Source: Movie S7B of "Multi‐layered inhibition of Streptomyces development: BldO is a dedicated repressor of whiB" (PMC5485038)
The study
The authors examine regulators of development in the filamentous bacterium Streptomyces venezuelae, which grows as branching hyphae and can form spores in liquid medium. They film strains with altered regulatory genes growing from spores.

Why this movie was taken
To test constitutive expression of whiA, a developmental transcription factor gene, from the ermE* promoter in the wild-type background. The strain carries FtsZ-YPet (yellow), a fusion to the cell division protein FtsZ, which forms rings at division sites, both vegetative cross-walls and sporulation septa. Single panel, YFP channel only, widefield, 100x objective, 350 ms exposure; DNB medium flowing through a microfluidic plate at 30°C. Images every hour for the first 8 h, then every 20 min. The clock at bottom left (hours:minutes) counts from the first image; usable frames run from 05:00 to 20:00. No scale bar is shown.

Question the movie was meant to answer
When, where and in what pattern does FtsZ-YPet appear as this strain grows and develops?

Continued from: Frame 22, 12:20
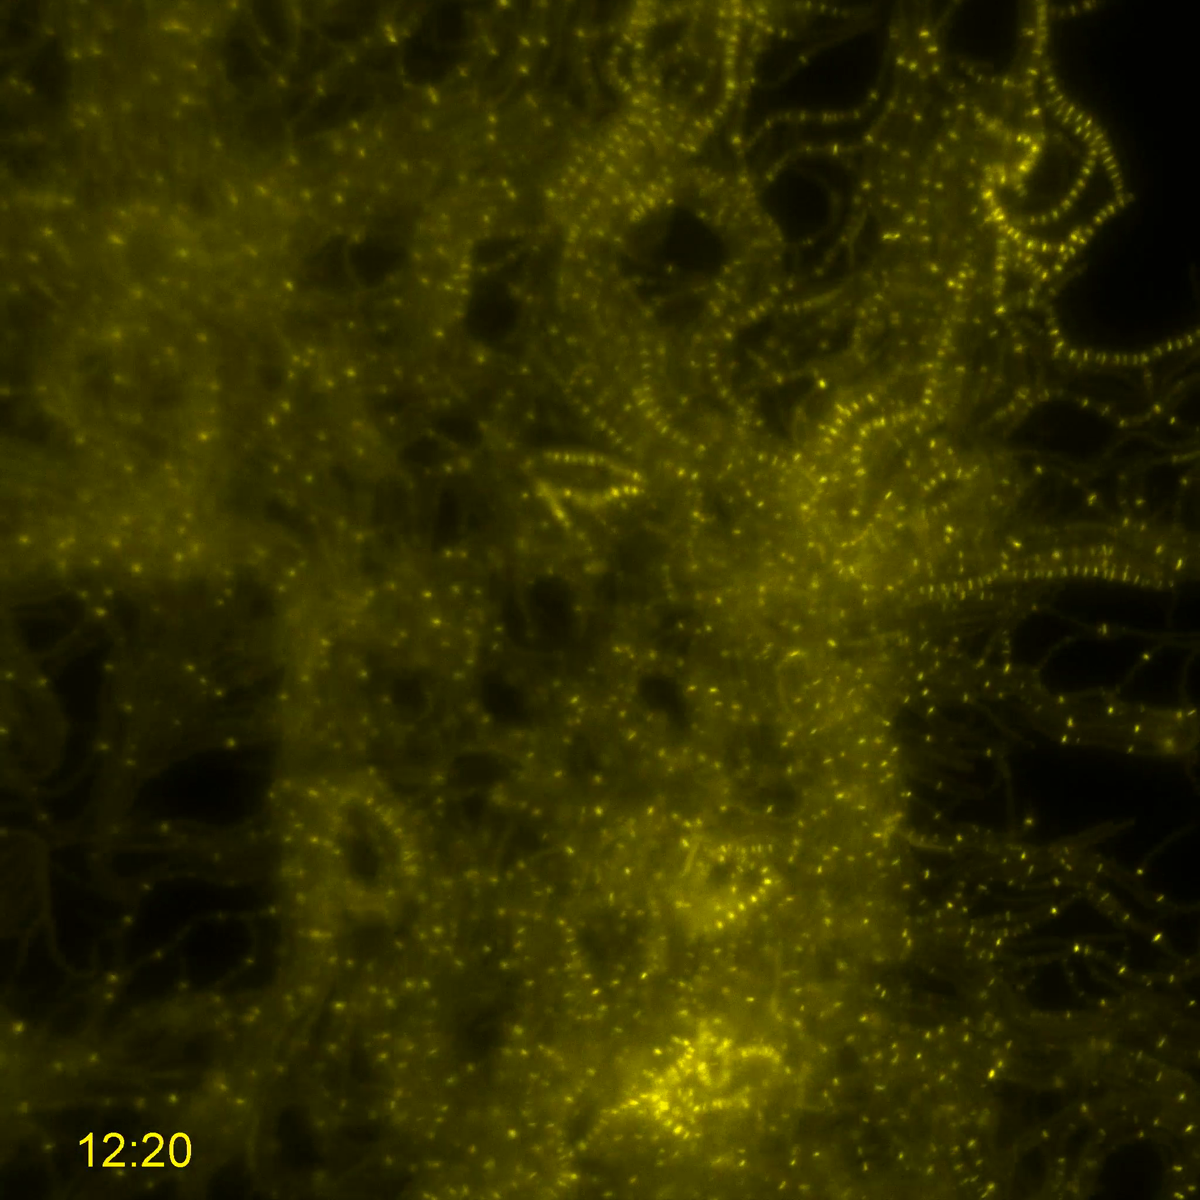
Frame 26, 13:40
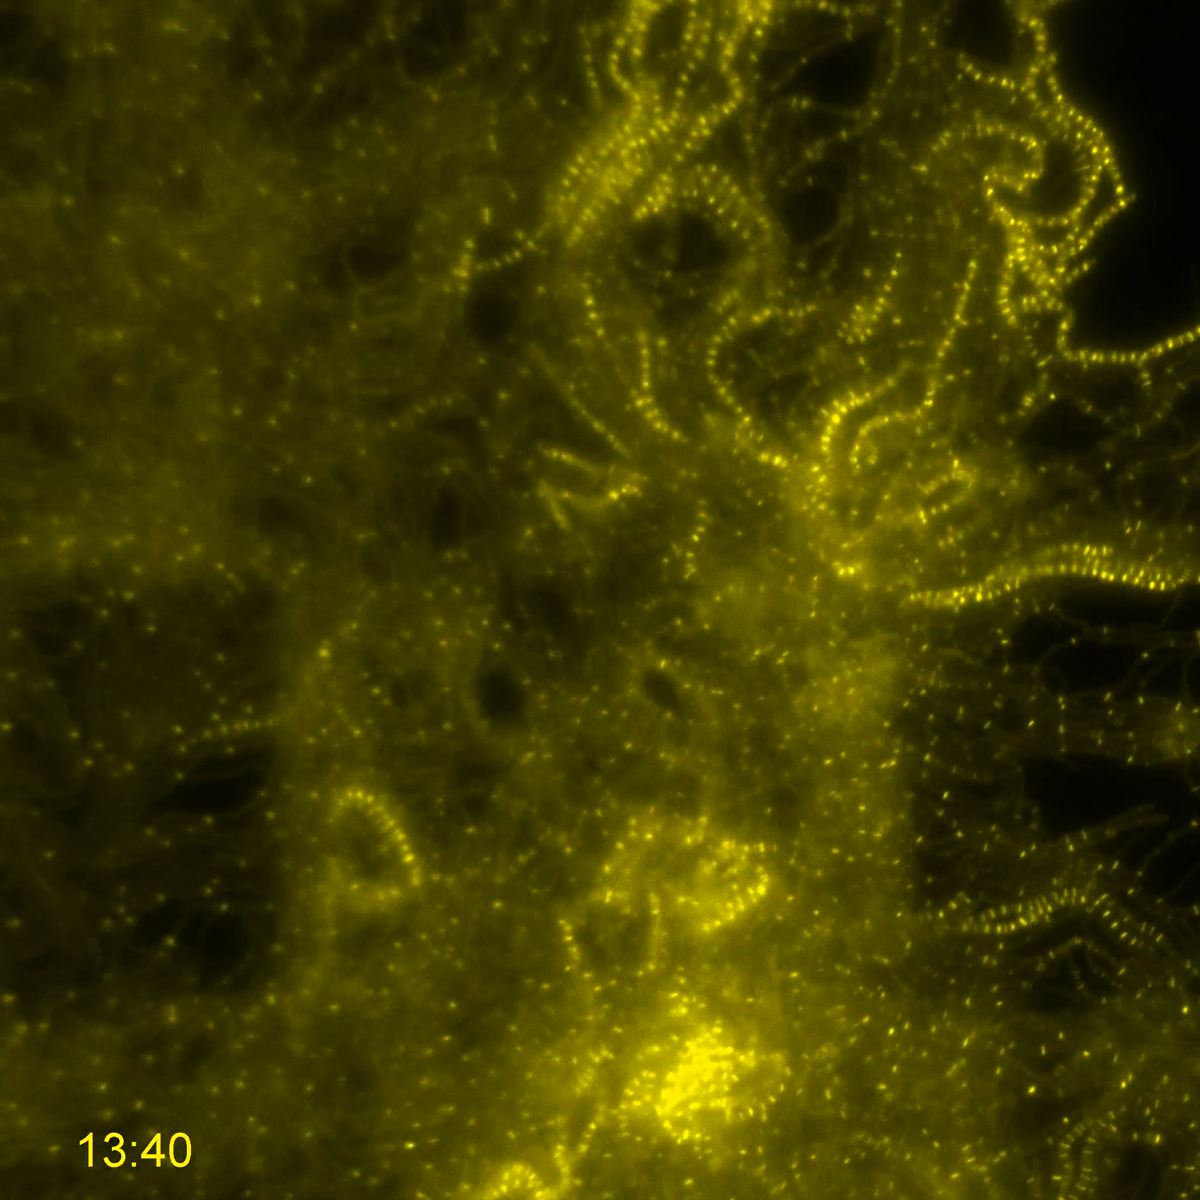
Sporulation septation is spreading hypha by hypha. Among the lower-right branches, one neighbouring pair went from the first faint, close-set FtsZ-YPet bars at 12:20 to regular rows by 12:40 and clear parallel ladders by 13:20. The delay of about two hours relative to the first ladders supports local commitment followed by fast ring assembly. A looped hypha near the left edge of the central mat also filled in, the upper-central bundles became continuous ladders, and the knot in the lower-central mat brightened further.

The ladder beside the plate edge roughly doubled in signal over this interval, while an isolated, unladdered hypha just beyond that edge stayed about as dim as before. FtsZ production is therefore probably raised in committed hyphae and not across the colony. The outer upper-right loops and the plate-edge ladder kept their course and most of their bars, so these rings persist for well over an hour, probably while septal wall is built. The first curved hypha at the upper right is further on: its bars have shrunk to uneven beads, and its outline in transmitted light of the same field is becoming lumpy, as expected if septa are closing there.

Around the ladders and in the left mat, bars have become fainter and sparser. Those hyphae may be losing division activity as growth slows, though thickening out of focus or bleaching could contribute. Since they share the flow and presumably express the same construct, extra WhiA alone still does not enforce synchronous sporulation.

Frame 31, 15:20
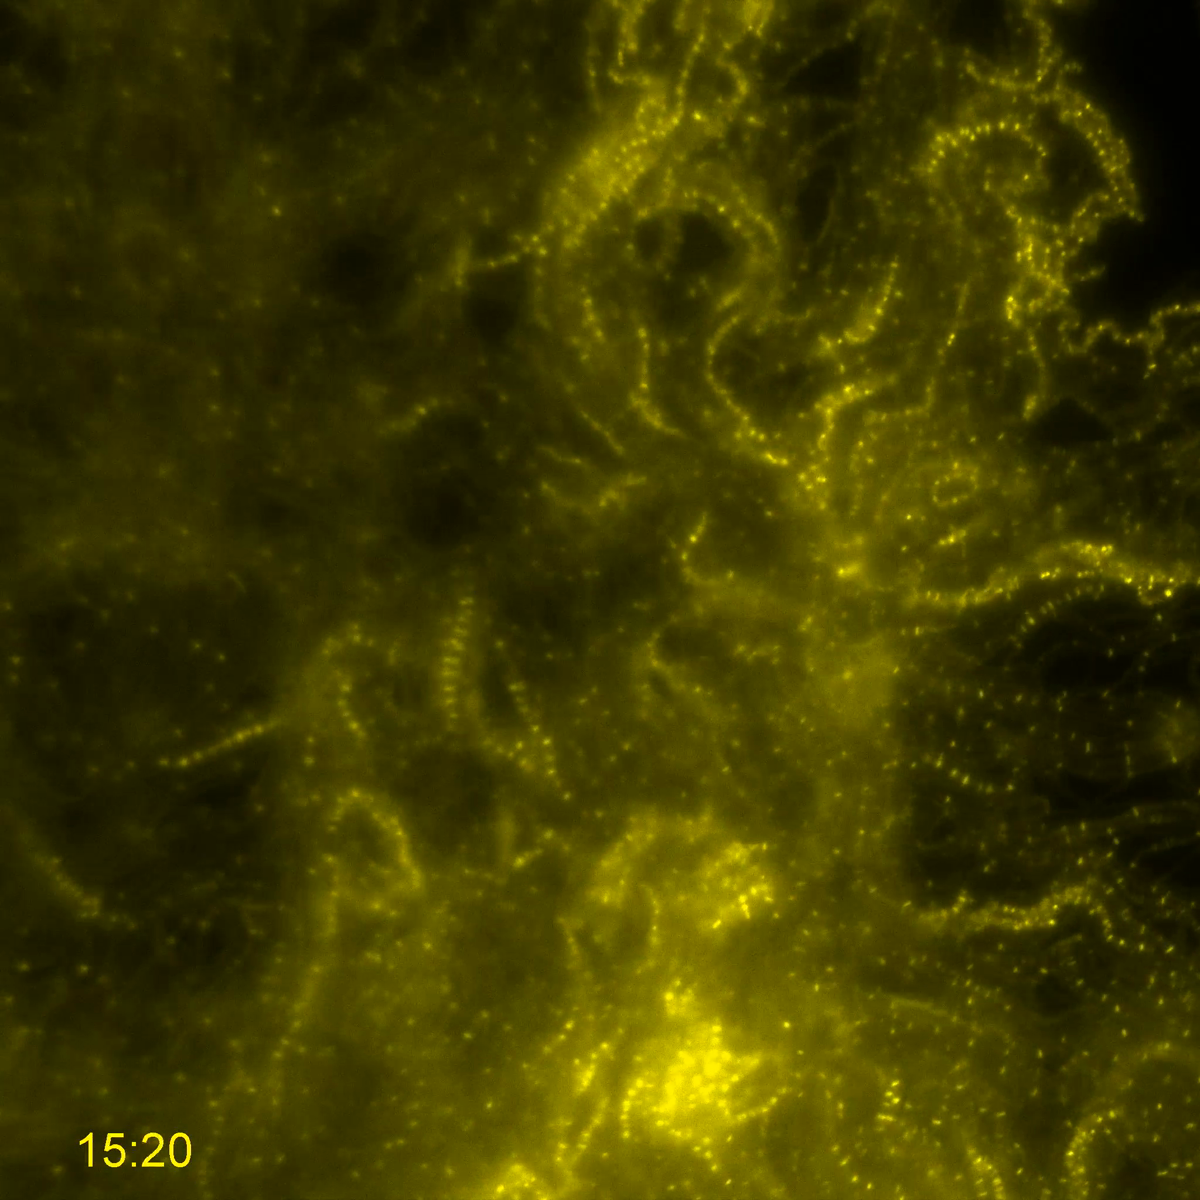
The first hyphae to sporulate are now finishing septation, while others are only starting. In the ladders beside the right-hand plate edge, FtsZ-YPet bars were still mostly regular at 14:00, blurred into a smoother glow along part of their length by 14:20, then gave way to uneven spots, roughly two hours after those ladders became clear. A short upper-central ladder likewise turned into an almost even glow by 14:40, then dimmed. Rings probably disassemble as septa close, releasing FtsZ into the spore compartments; in wild-type hyphae studied elsewhere, sporulation rings disassemble after about two hours [PMC8748795]. A focus shift could add to the blur, but sharp bars persist elsewhere.

The outer loops at the upper right turned jagged by about 14:20, and the smooth ladder-bearing hypha below them became kinked by 14:40. Transmitted light of the same field shows these hyphae as strings of rounded compartments by then, so the kinks are spore chains flexing at their new septa. The plate-edge hypha is beaded in the same way at 15:20. The lower-right pair has begun to lose its regular bars, but its outline is not yet clearly beaded. The lower-central knot reached its peak FtsZ-YPet signal around 14:20.

Meanwhile, a new ladder in the left-central mat emerged faintly around 14:20 and was clear by 15:00, with others near the left plate edge and in the lower right corner. Sporulation thus remains staggered despite constitutive whiA.

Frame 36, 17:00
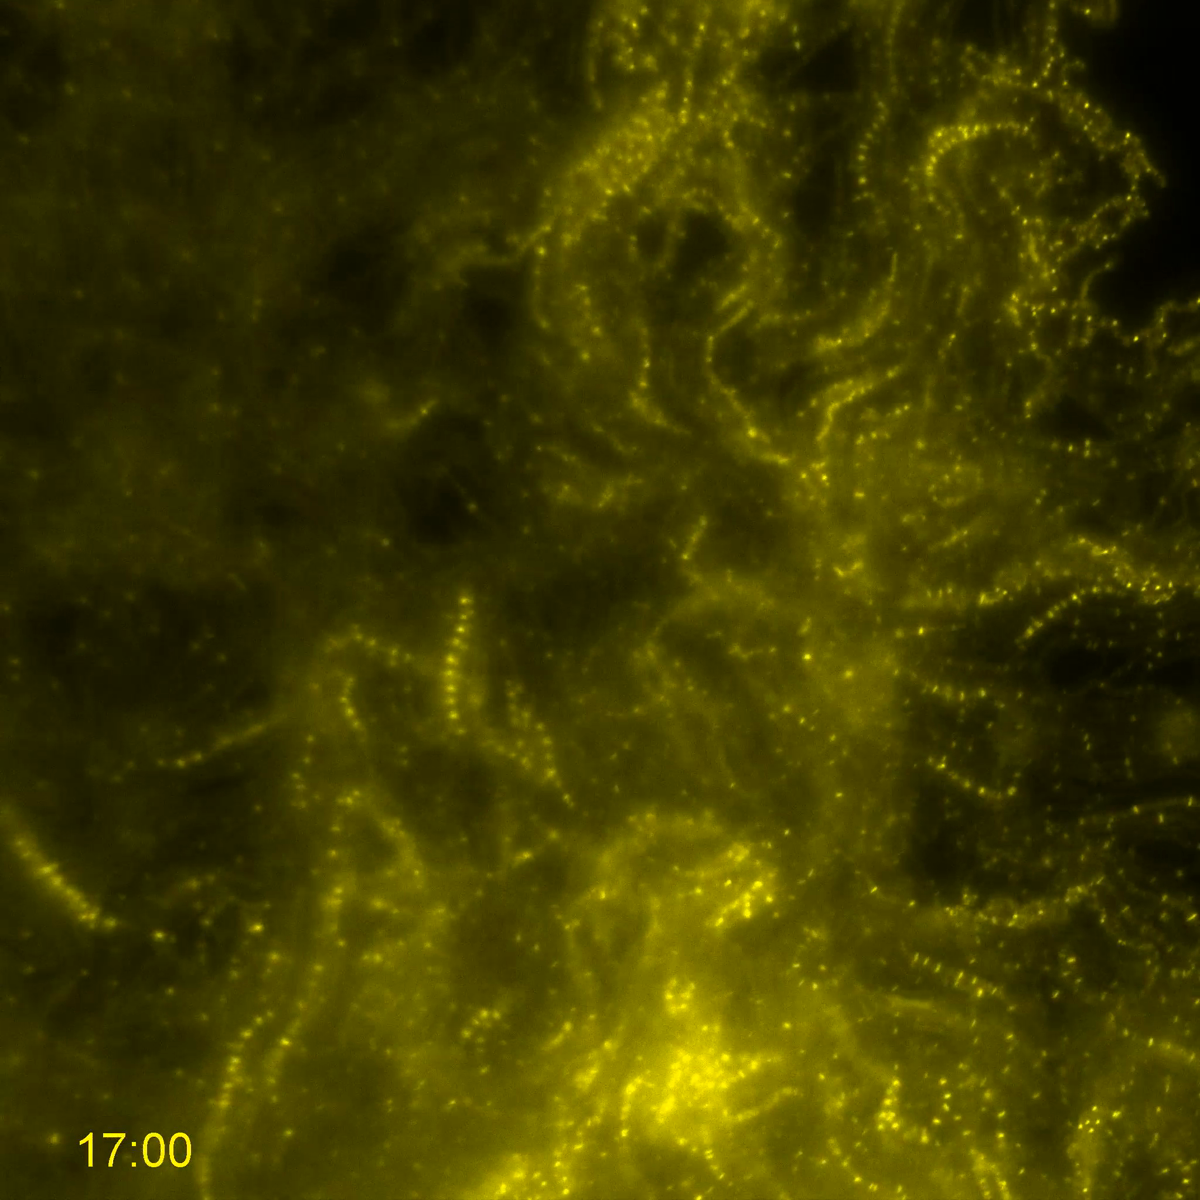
Sporulation septation is now running at different stages side by side. Older ladders are winding down: the kinked chains at the upper right, the lower-right pair and the bundle beside the plate edge lost FtsZ-YPet gradually, leaving uneven spots where there had been nearly continuous rows. In transmitted light all three are now chains of rounded spores, which supports ring disassembly after septation, though bleaching may add to the loss.

Other hyphae are still committing. The left-edge ladder, faint at 15:20, nearly doubled in brightness above its surroundings, in both its bars and the cytoplasm between them, suggesting continued FtsZ production. A second ladder, only a faint dotted line at 15:20, became clear in the lower-left mat by 16:00, and short rows sharpened just inside the right-hand plate edge and in the upper-central region. Short rows of close-set bars also formed on hyphae beyond that edge.

In the left-central ladder, nine broad bars narrowed by about a quarter across the hypha and became compact beads by about 16:40, growing brighter while keeping their positions and spacing. That is probably rings concentrating as they begin to constrict, although focus or slight hyphal rotation could mimic it; no beaded outline shows there in transmitted light, so septation is not confirmed. With extra WhiA, entry into sporulation still spans hours.

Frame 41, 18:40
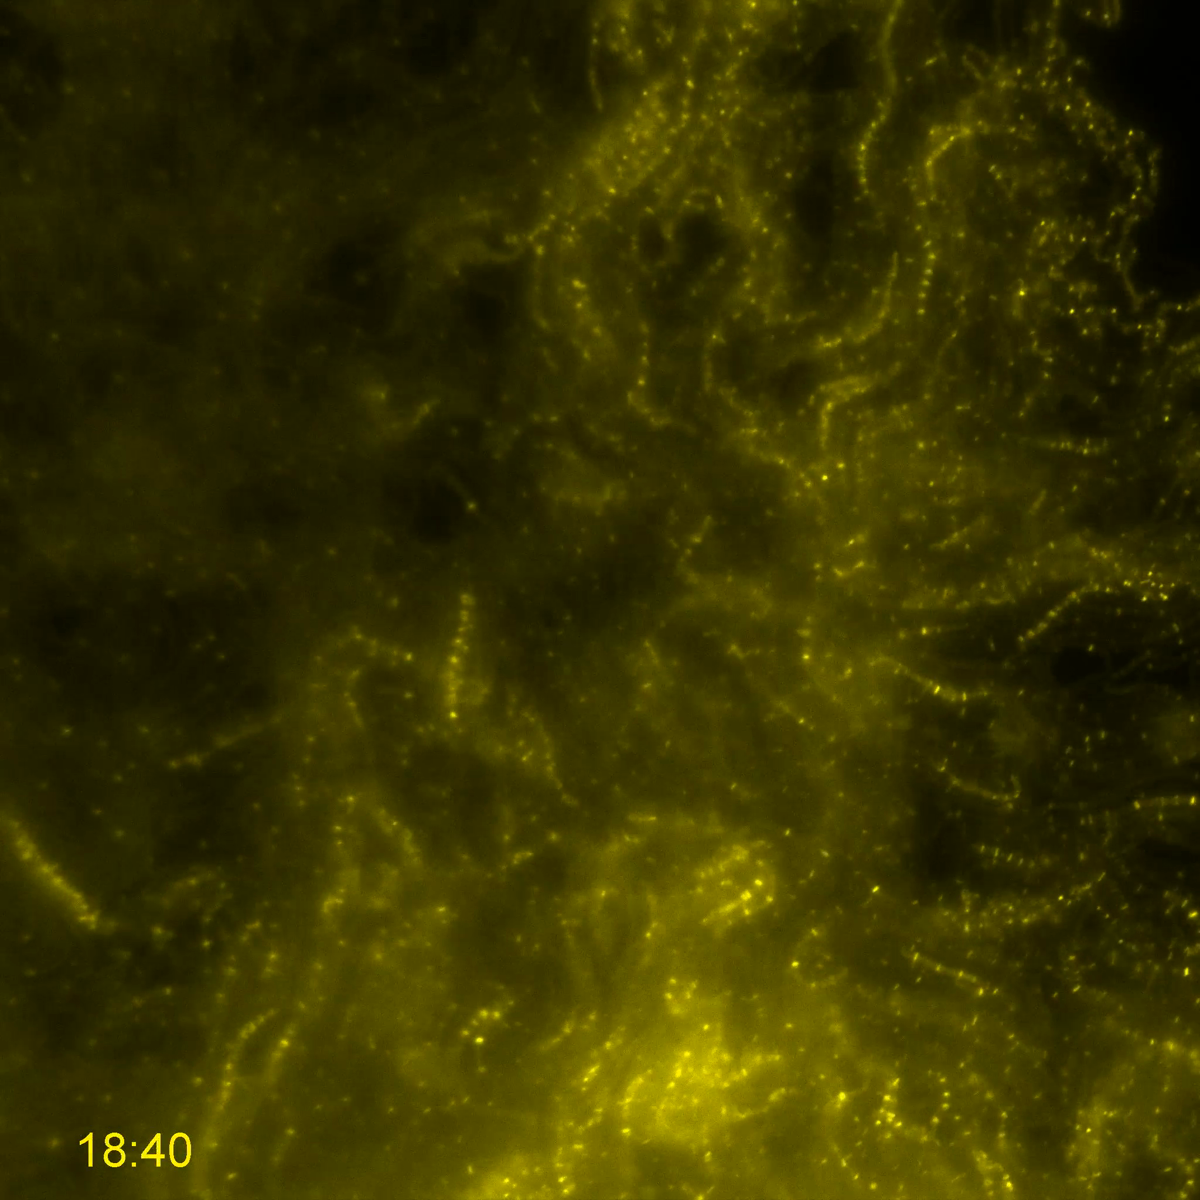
Sporulation septation is now winding down in more hyphae than it is starting in. The left-central ladder still holds its nine compact FtsZ-YPet beads in place, more than three hours after it became clear, but it has dimmed by about a fifth since 17:00. The mat as a whole dimmed by a similar proportion, so this fading need not mean that its rings have disassembled. Its outline is still unbeaded in transmitted light, and these rings have lasted longer than those of the first ladders. In the lower-right mycelium, a short ladder of transverse bars gave way to a smoother line, and the curved upper-right row lost most of its beads.

Beyond the right-hand plate edge, the short rows visible at 17:00 are losing their bars. Two of them have smoothed into lines with a few bright spots, without a beaded outline in transmitted light, so those runs were probably transient and did not reach spores.

A few hyphae are still committing. In the upper-right mat, a stretch with no ladder at 17:00 gained faint close-set bars by 18:00 and a clear short ladder by 18:40, and another short row formed beyond the plate edge from about 17:40. The left-edge ladder remains bright. Late entrants amid finishing neighbours keep pointing to a local timing signal other than WhiA supply.

The overall dimming probably reflects reduced FtsZ levels or growth, though bleaching could contribute.

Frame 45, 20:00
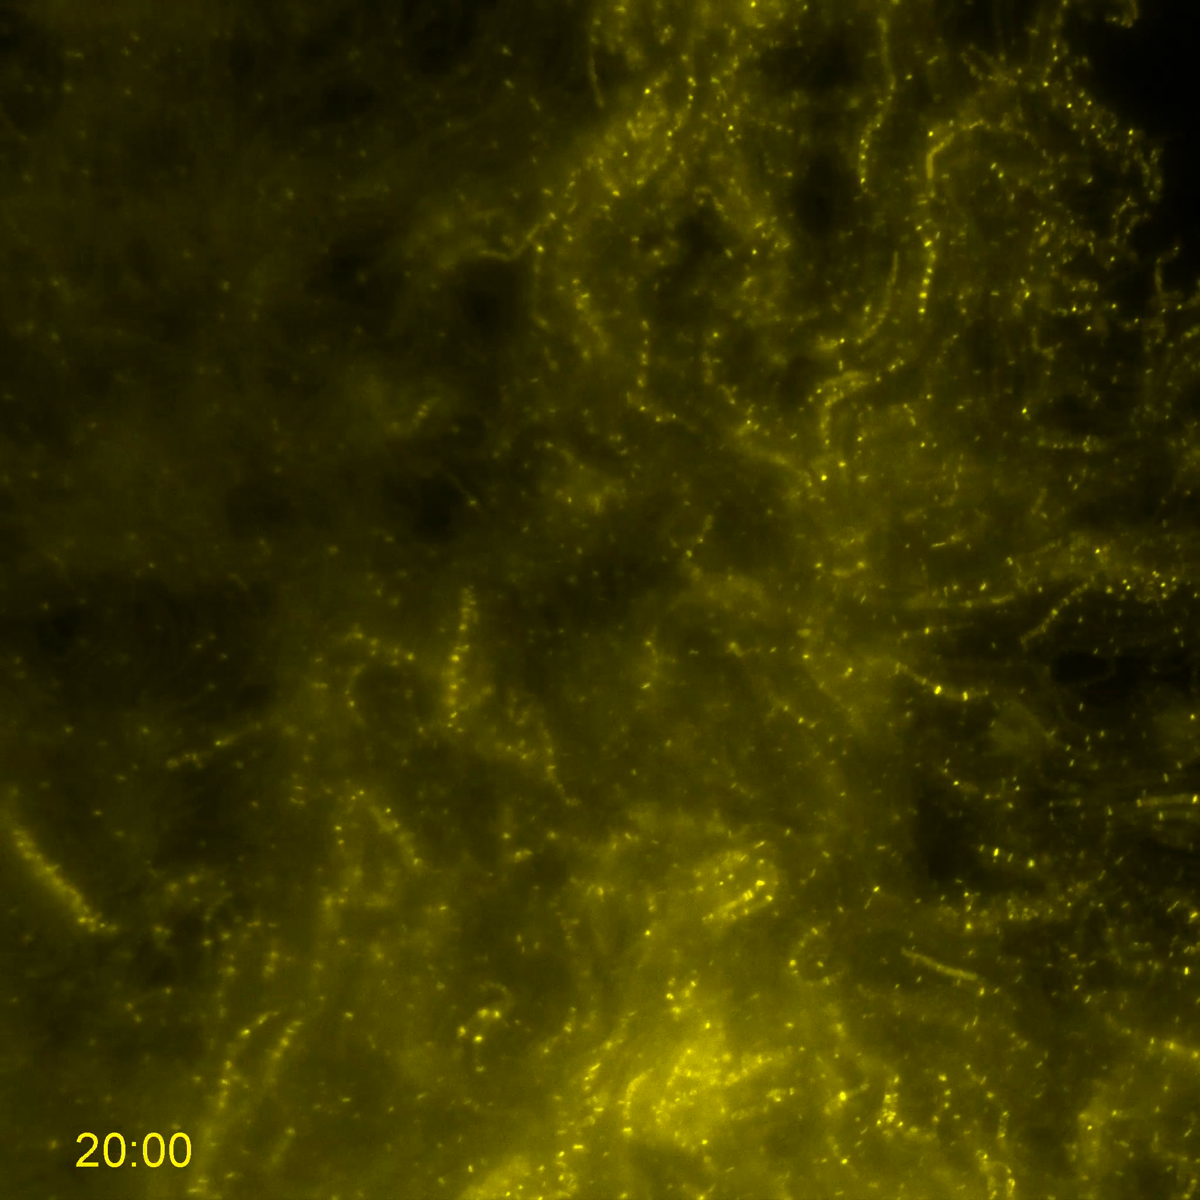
Sporulation septation continues to wind down, with few hyphae entering. In the upper-right mat, the newest short ladder moved to a later stage: its FtsZ-YPet bars became compact, brighter beads by 19:20 and stayed in register through 20:00, consistent with rings concentrating as they constrict, though focus could contribute. In the lower-right mycelium, a short hypha lost its remaining beads by 19:20 and now glows almost evenly, as expected if rings disassemble and release FtsZ into the compartments. The left-central ladder fades slightly further but its beads are still countable, and the left-edge ladder is somewhat dimmer.

Beyond the right-hand plate edge, the row that was still regular at 18:40 broke down to two bright spots, and its neighbours stay as smooth lines with few bars. No spore chain shows along them in transmitted light, so probably not every short run commits.

Transmitted light of the same field shows rounded spores in chains and loose groups where the first ladders stood at the upper right, beside the plate edge and in the lower mat, while most of the mat still looks like smooth, unsporulated hyphae. Overall, with constitutive whiA, these hyphae grew vegetatively for about ten hours before laddering asynchronously. The parent strain, filmed in the same study, formed its first ladders about eight hours after its germ tubes appeared and was also staggered, so added WhiA gives no sign of early or synchronised sporulation.

